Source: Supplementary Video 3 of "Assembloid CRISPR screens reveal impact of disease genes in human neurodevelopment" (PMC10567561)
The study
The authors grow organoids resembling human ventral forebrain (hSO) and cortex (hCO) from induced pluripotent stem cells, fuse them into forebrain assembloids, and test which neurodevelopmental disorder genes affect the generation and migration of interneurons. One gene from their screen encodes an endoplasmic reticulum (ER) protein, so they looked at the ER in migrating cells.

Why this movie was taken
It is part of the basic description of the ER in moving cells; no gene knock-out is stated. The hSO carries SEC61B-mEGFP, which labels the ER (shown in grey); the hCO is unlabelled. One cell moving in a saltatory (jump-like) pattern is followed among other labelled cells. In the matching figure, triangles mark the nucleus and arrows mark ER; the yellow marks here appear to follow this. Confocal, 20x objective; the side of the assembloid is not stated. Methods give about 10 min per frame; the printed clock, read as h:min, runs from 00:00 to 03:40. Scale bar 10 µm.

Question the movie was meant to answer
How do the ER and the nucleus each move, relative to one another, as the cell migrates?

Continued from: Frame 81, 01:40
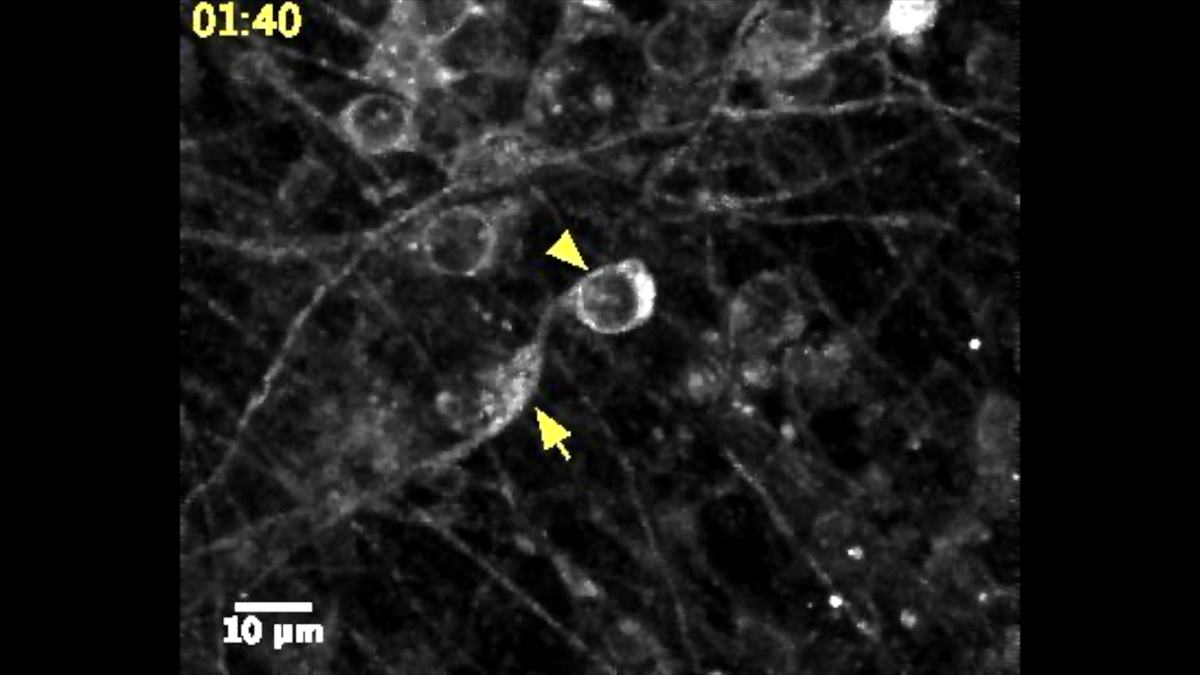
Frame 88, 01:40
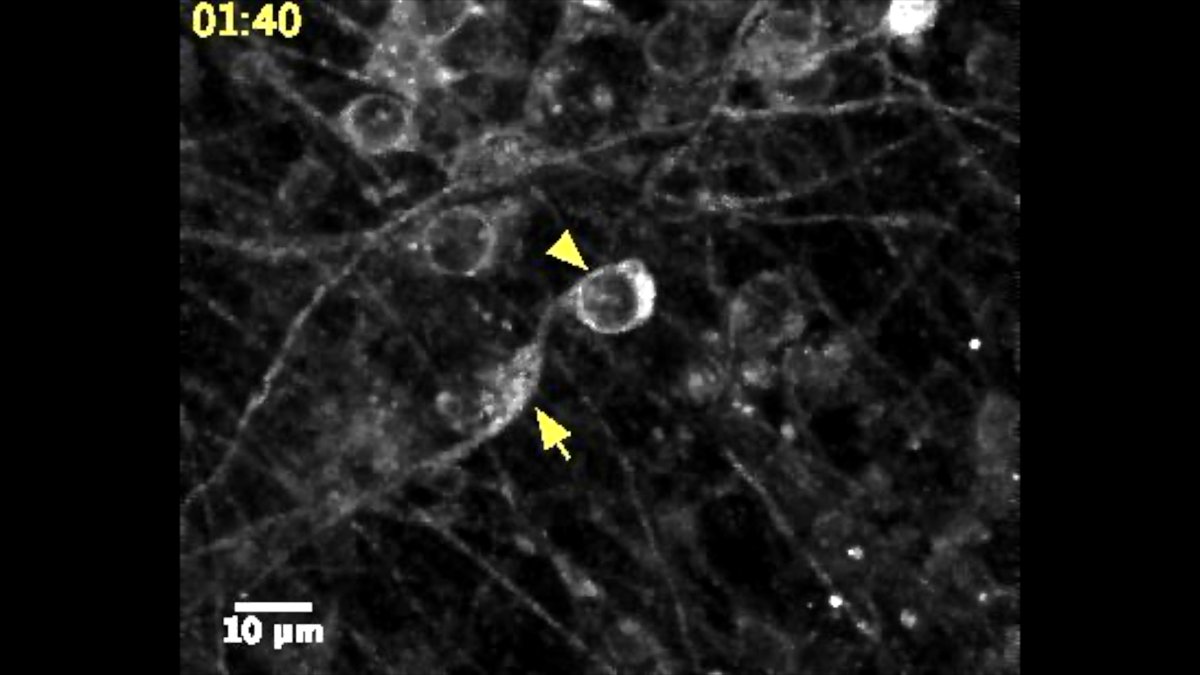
The cell shows no new movement because the clock still reads 01:40 and the same time point is being held, so this adds nothing to how long the nucleus waits.

The held view does show that the cell divides its ER differently from the first step. Before the first jump, most SEC61B signal lay in the bulge ahead. Now the brightest ER is a crescent behind the round nucleus, while the forward swelling is dimmer. Moving ER ahead therefore doesn't require emptying the rear; the cell may also simply be earlier in this cycle, since the gap is about 17 µm against 28 µm before the first jump.

In other migrating interneurons, the centrosome enters such a swelling before the nucleus moves (PMC7642122), and can travel far from the resting nucleus together with ER and Golgi (PMC4522564); neither centrosome nor Golgi is labelled here. The labelled neck is under about 2 µm wide, so the roughly 7-8 µm nucleus would again probably have to squeeze or widen it.

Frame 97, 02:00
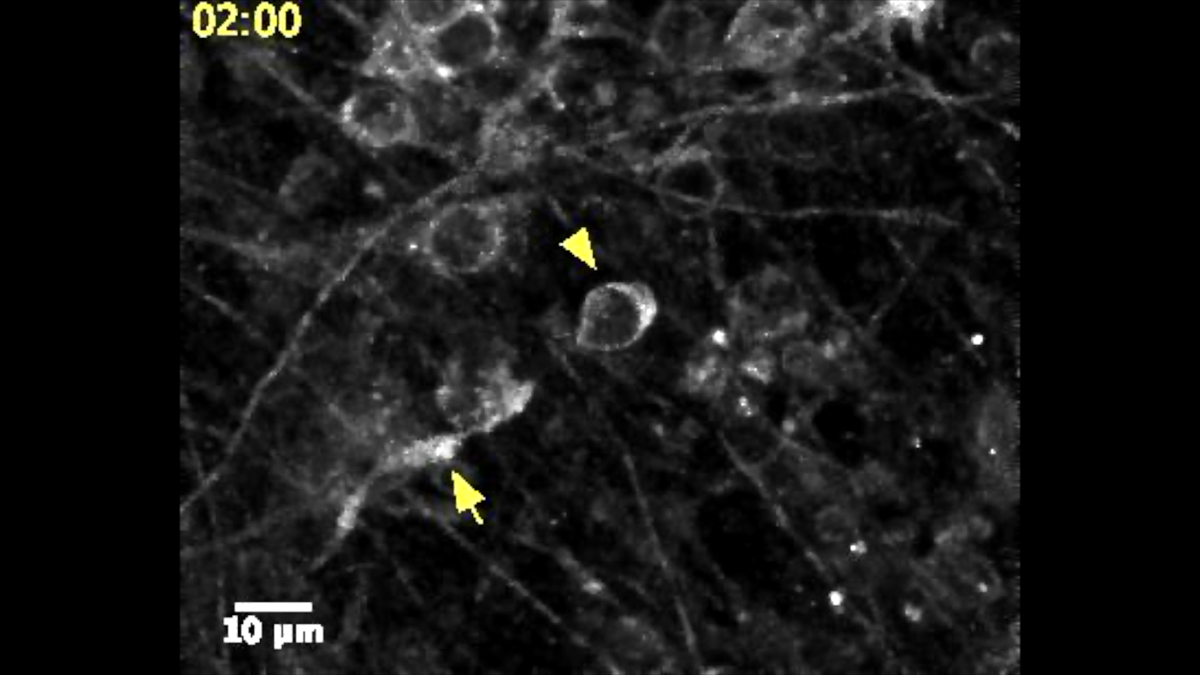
The cell is carrying its second ER-first step further, while its nucleus mostly waits. Dense ER has streamed down the leading process, taking the brightest forward patch (arrow) from about 17 to nearly 30 µm ahead of the nucleus, similar to the gap before the first jump. The nucleus crept only about 2-3 µm.

At 01:50 the neck was a thin, straight thread and the soma tapered toward it, suggesting tension between the two parts. By 02:00 the thread can't be seen, though the nuclear outline still points forward. The ER there may be too sparse or out of focus, so this doesn't show severing. The rear cap has shrunk to a crescent, but whether its ER moved forward is unclear.

ER now also fills a steeper distal segment than the earlier path, possibly a leading-process branch. The process runs along the edge of the mottled round cell, which has not moved, so some of the broad signal at the ribbon's near end may be that neighbour's.

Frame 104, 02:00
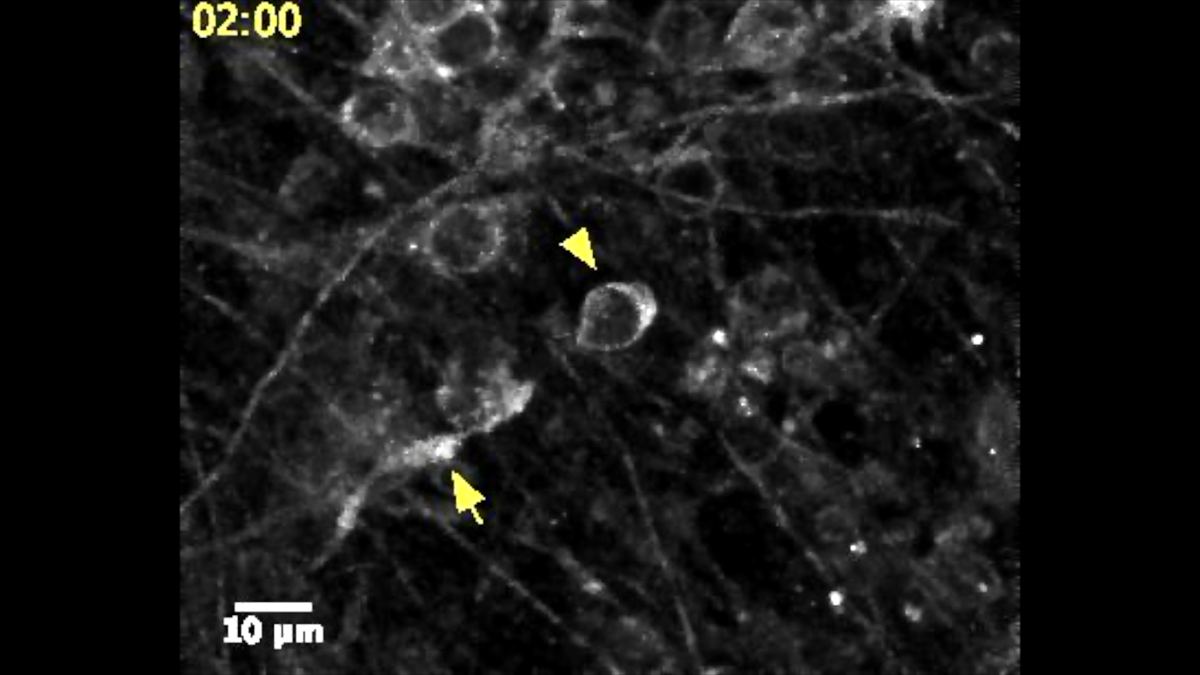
The cell shows no new movement because the clock still reads 02:00 and the same time point is being held, so this doesn't lengthen the nucleus's wait.

The held view does show that the cell spreads its forward ER differently in this step. Before the first jump, it gathered ER into a compact bulge, whereas dense SEC61B signal now forms a ribbon roughly 30 µm long down the leading process, brightest near its middle. A stretch of about 9 µm between the nuclear envelope and the ribbon's near end has no clear labelled link, so only the thread seen at 01:50 ties the two together as one cell. Part of the broad near end may belong to the round cell beside it.

The nucleus keeps a complete labelled rim, a bright rear crescent and a point facing the ribbon. That shape would fit a forward pull, but it doesn't demonstrate one.

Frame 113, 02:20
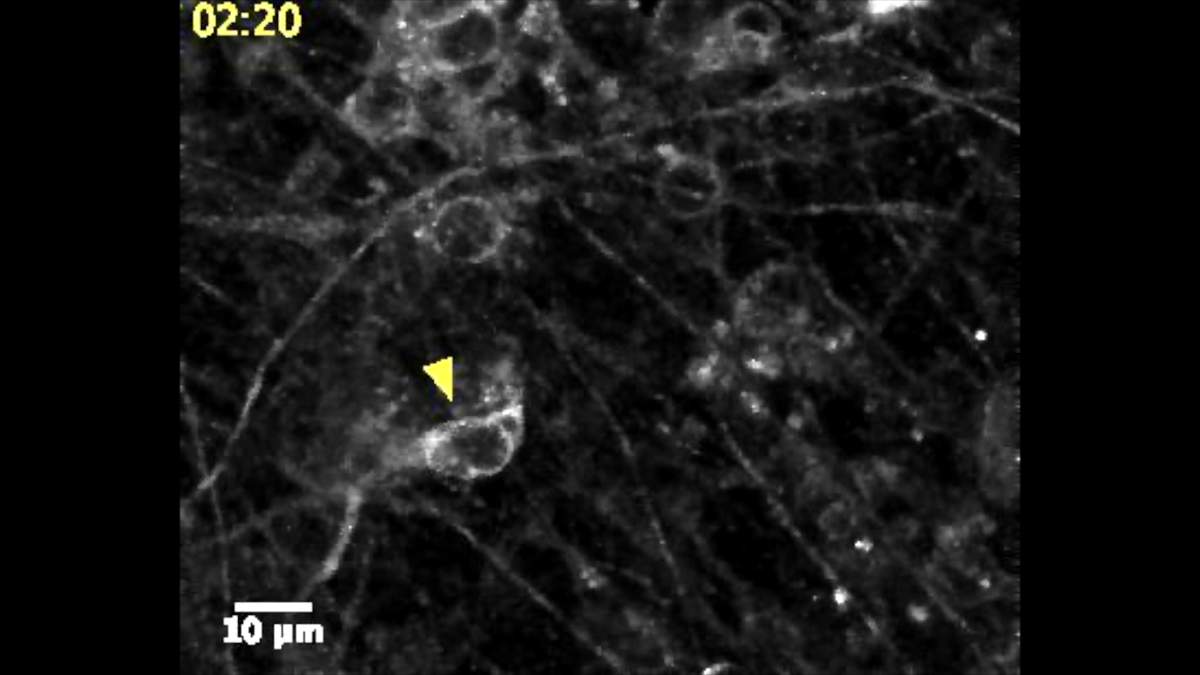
The cell has made its second nuclear jump. Between 02:00 and 02:10 its nucleus travelled roughly 22-23 µm, averaging at least 2 µm/min, into the path already occupied by the ER ribbon, leaving its old site empty while the neighbouring round cell stayed put. The ER-first order has therefore repeated, with a lead of about 30-40 minutes rather than an hour. The reunion also supports the view that the unlabelled gap at 02:00 was not a severed cell.

At 02:10 the nucleus was elongated along the path, about 11 by 6 µm, with dense ER packed against its front, as expected for a nucleus pulled or squeezed forward. By 02:20 it had moved only about 3-4 µm more. The ER wedge has dimmed and the rim is more even, so ER has probably redistributed around the nucleus, although focus changed too. Small ER-free compartments at the rear could be vacuoles or nuclear lobes. The distal leading process remains labelled, without a new bulge.

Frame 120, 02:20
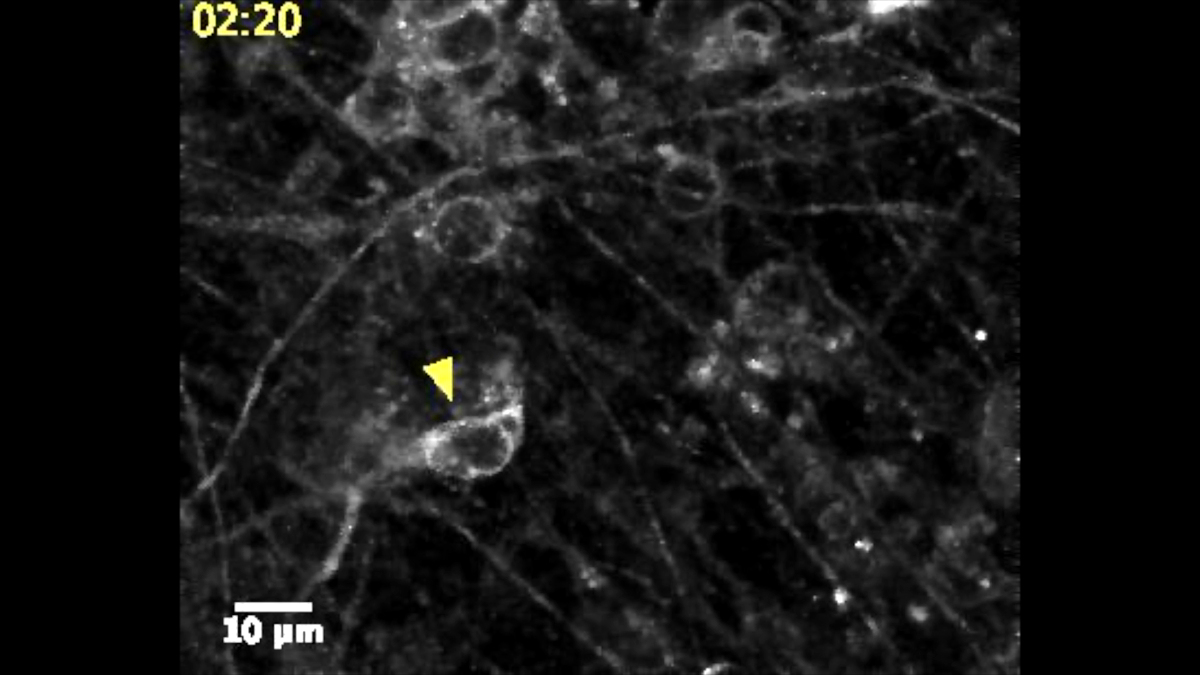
The cell shows no new movement because the clock still reads 02:20 and the same time point is being held, so this says nothing about how long the nucleus rests after its second jump.

The held view does show that the cell has brought nucleus and dense ER back together. SEC61B signal encloses the nucleus and continues into a short, dimming cone at its front, with no separate bulge ahead. The soma now lies against the mottled round cell that the leading process ran past before the jump. The mottled ER extending about 7-8 µm from the soma's rear corner is therefore that neighbour's, while only the bright spur where the two touch could be this cell's own trailing ER.

Beyond the cone, the labelled process turns sharply into its steep distal segment. If that is the leading process, the next step would require the ER, and then the nucleus, to change direction there.

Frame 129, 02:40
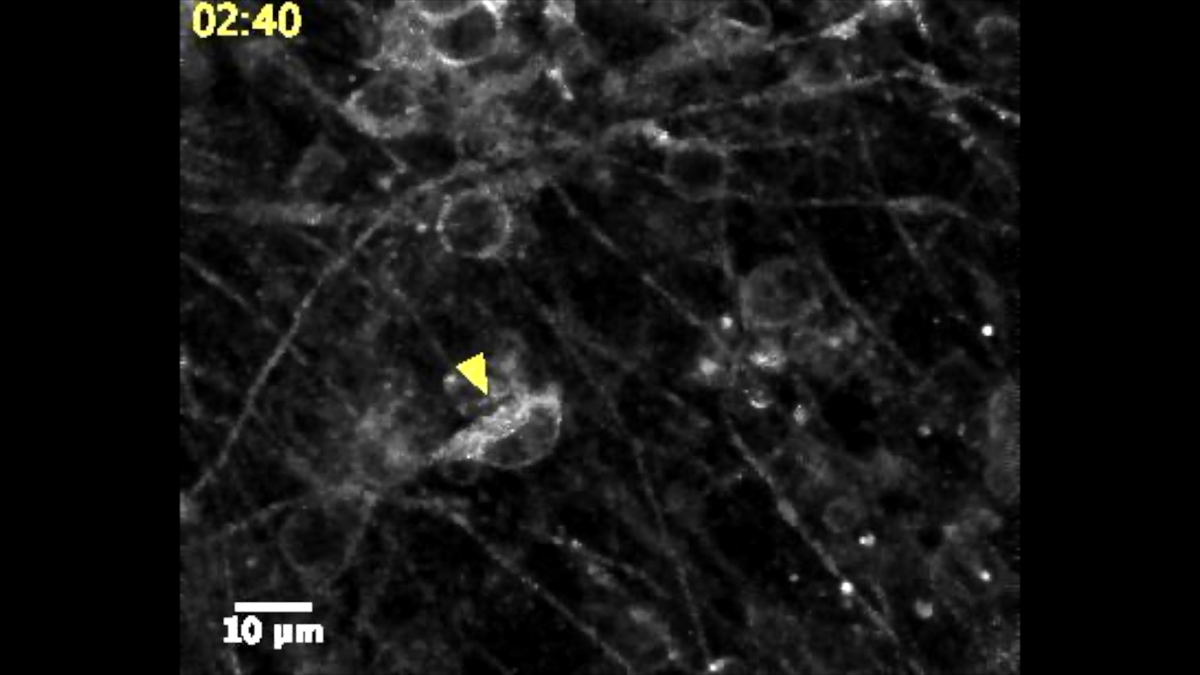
The cell hasn't started a third forward step; instead its nucleus has slid back, away from the leading process. Allowing for the small shift of the neighbouring round cell, it retreated about 2-3 µm by 02:30 and about 6 µm in total by 02:40, far slower than either jump. Recoil as forward pull relaxes could explain this, as could repositioning within the soma, though focus changed too.

The ER did not simply follow. At 02:30 SEC61B signal filled a thicker cone in front of the nucleus; by 02:40 it had become a dense wedge running along the nucleus's flank to a forward point, with only a thin rim on the opposite side. The cell may be reloading its front, but no separate bulge has formed. The steep distal process has dimmed, through ER withdrawal or defocus.

The mottled round cell beside the soma stayed put as the soma slid past it, which confirms that the soma itself moved relative to the tissue.

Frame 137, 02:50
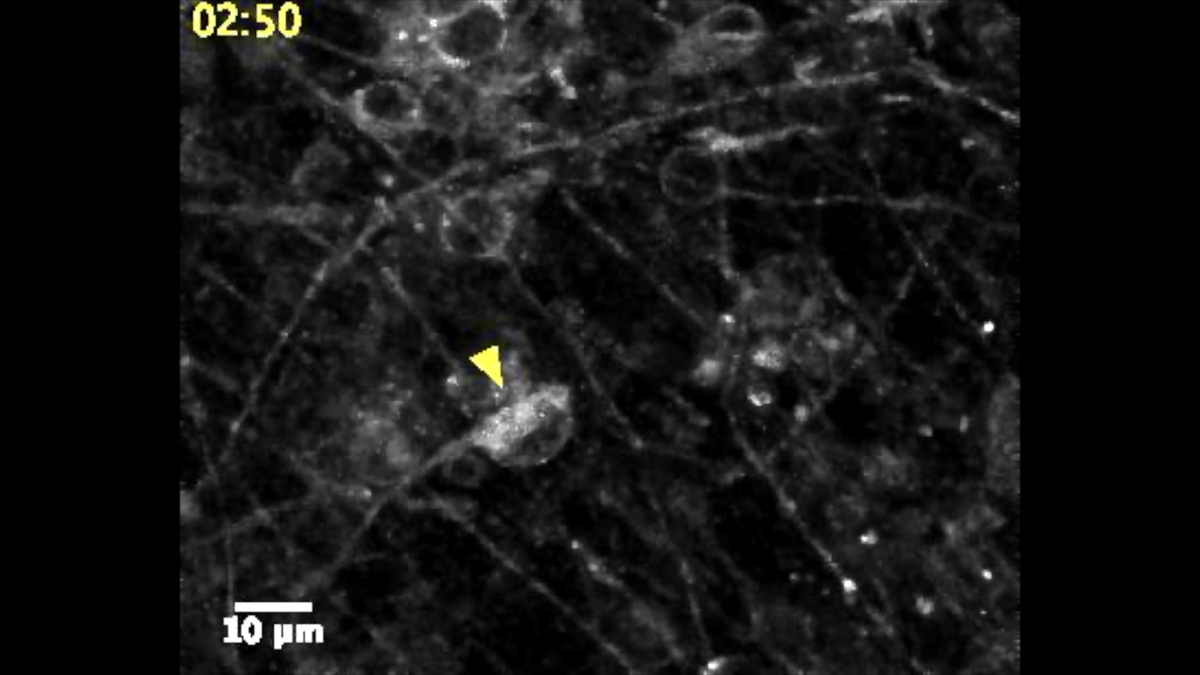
The cell is still not stepping forward; it has pulled its ER back toward the nucleus, which has slid only another 1-2 µm rearward while the neighbouring round cell barely moved. The tip of the dense SEC61B wedge withdrew about 5-6 µm, leaving a shorter, broader mass packed against the front and flank of the nucleus. The ER therefore shifts more than the nucleus in this direction too, and the 02:40 suggestion of front reloading is weakened. Reduced forward transport or relaxing tension could let the ER flow back, though rotation of the soma could also shorten the wedge.

The cell has kept its polarity: a straight leading process runs from the ER mass and can be followed about 25 µm ahead. Its clearer distal signal makes defocus the likelier reason it dimmed at 02:40, rather than lasting ER withdrawal. It now follows a straighter path, so the sharp turn facing the next step has eased. No separate ER bulge has formed along it.

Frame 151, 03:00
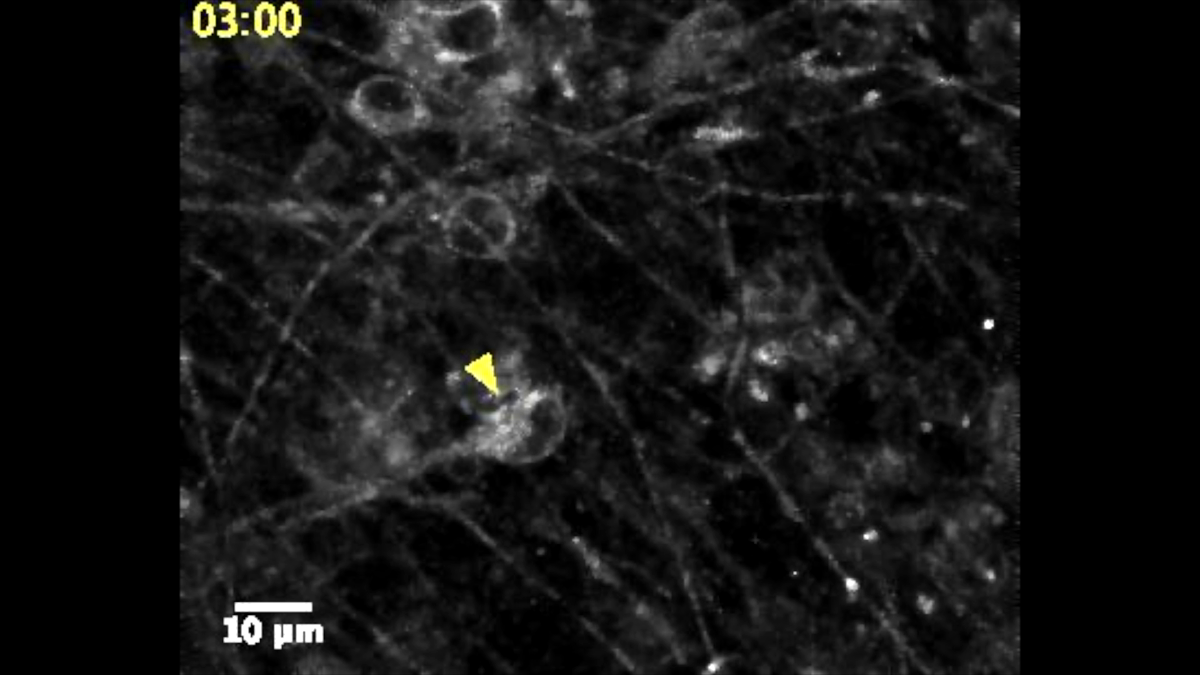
The cell stays paused between steps, and its rearward slide has stopped. Its nucleus shifted by less than about 1 µm, no more than the neighbouring round cell, so the retreat that began after 02:20 hasn't continued.

The ER remains on the leading side but looks looser: the dense wedge at 02:50 has become a dimmer, mottled mass, with small dark spaces within it and along its edge. ER membranes may be spreading out or being pushed aside by organelles that exclude SEC61B. The plane of focus has also shifted, since neighbouring cells and neurites changed too, so lower signal doesn't show ER loss.

The process from the ER mass now appears to run along a shallower path, and the steep distal segment has faded. The cell could be redirecting its leading process, but a faint neurite already lay along that path at 02:50, so the two may simply overlap. No separate ER bulge has formed ahead, so a third ER-first step isn't yet evident.

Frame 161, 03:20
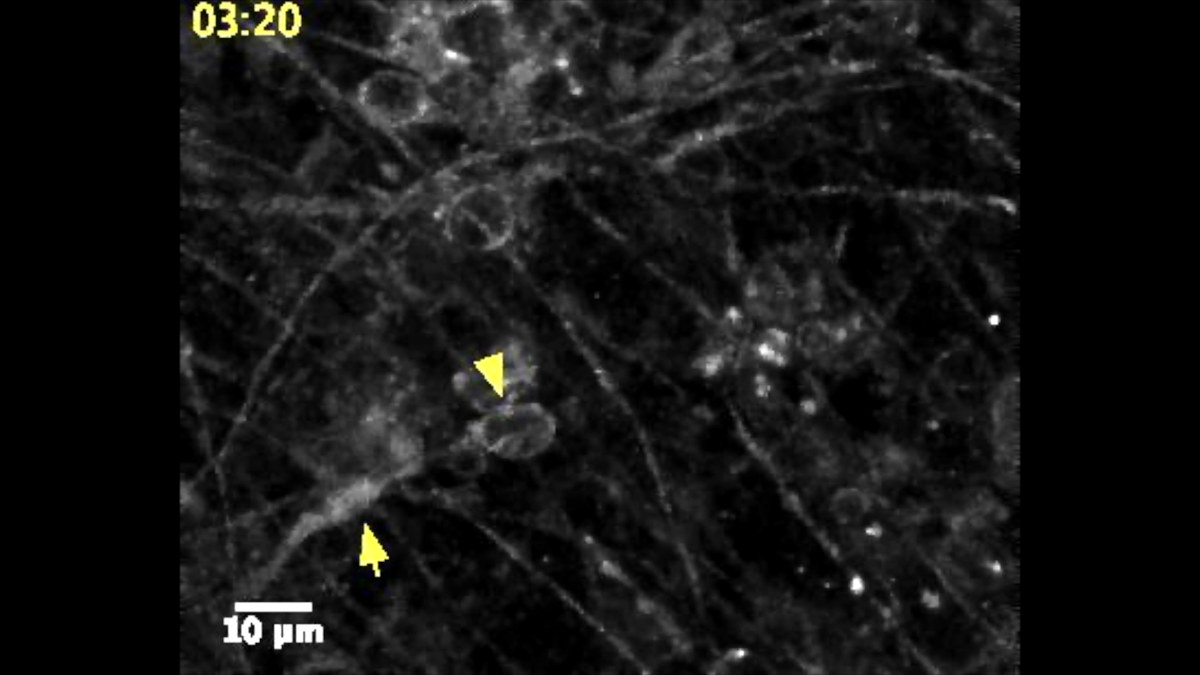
The cell has begun a third ER-first step. At 03:10 its ER streamed from the front of the soma into a broad, continuous leading process that tapered to a small swollen tip. By 03:20 most of the SEC61B signal had cleared the soma and gathered into an elongated bulge (arrow) centred about 24 µm ahead of the nucleus, somewhat short of the 28-30 µm separation before both earlier jumps.

The nucleus moved only about 3 µm forward, all of it by 03:10, and is now a thinly rimmed oval without the dense ER beside it. Bright streaks across it at 03:10 could be envelope folds, or ER lying above or below. The proximal neck has little signal, and as before the second jump, a faint or out-of-focus link is likelier than severing. A small labelled ring beside the neck has stayed in one place while this soma came and went, so it probably belongs to the surrounding tissue.

The leading process does not reoccupy the steep distal segment of the second step. It runs between that path and the shallow neurite, which remains separate, so the cell has probably redirected its leading process. In other migrating interneurons, leading-process branching helps set direction (PMC7642122); the swollen tip could be a growth cone, but SEC61B alone can't show that.

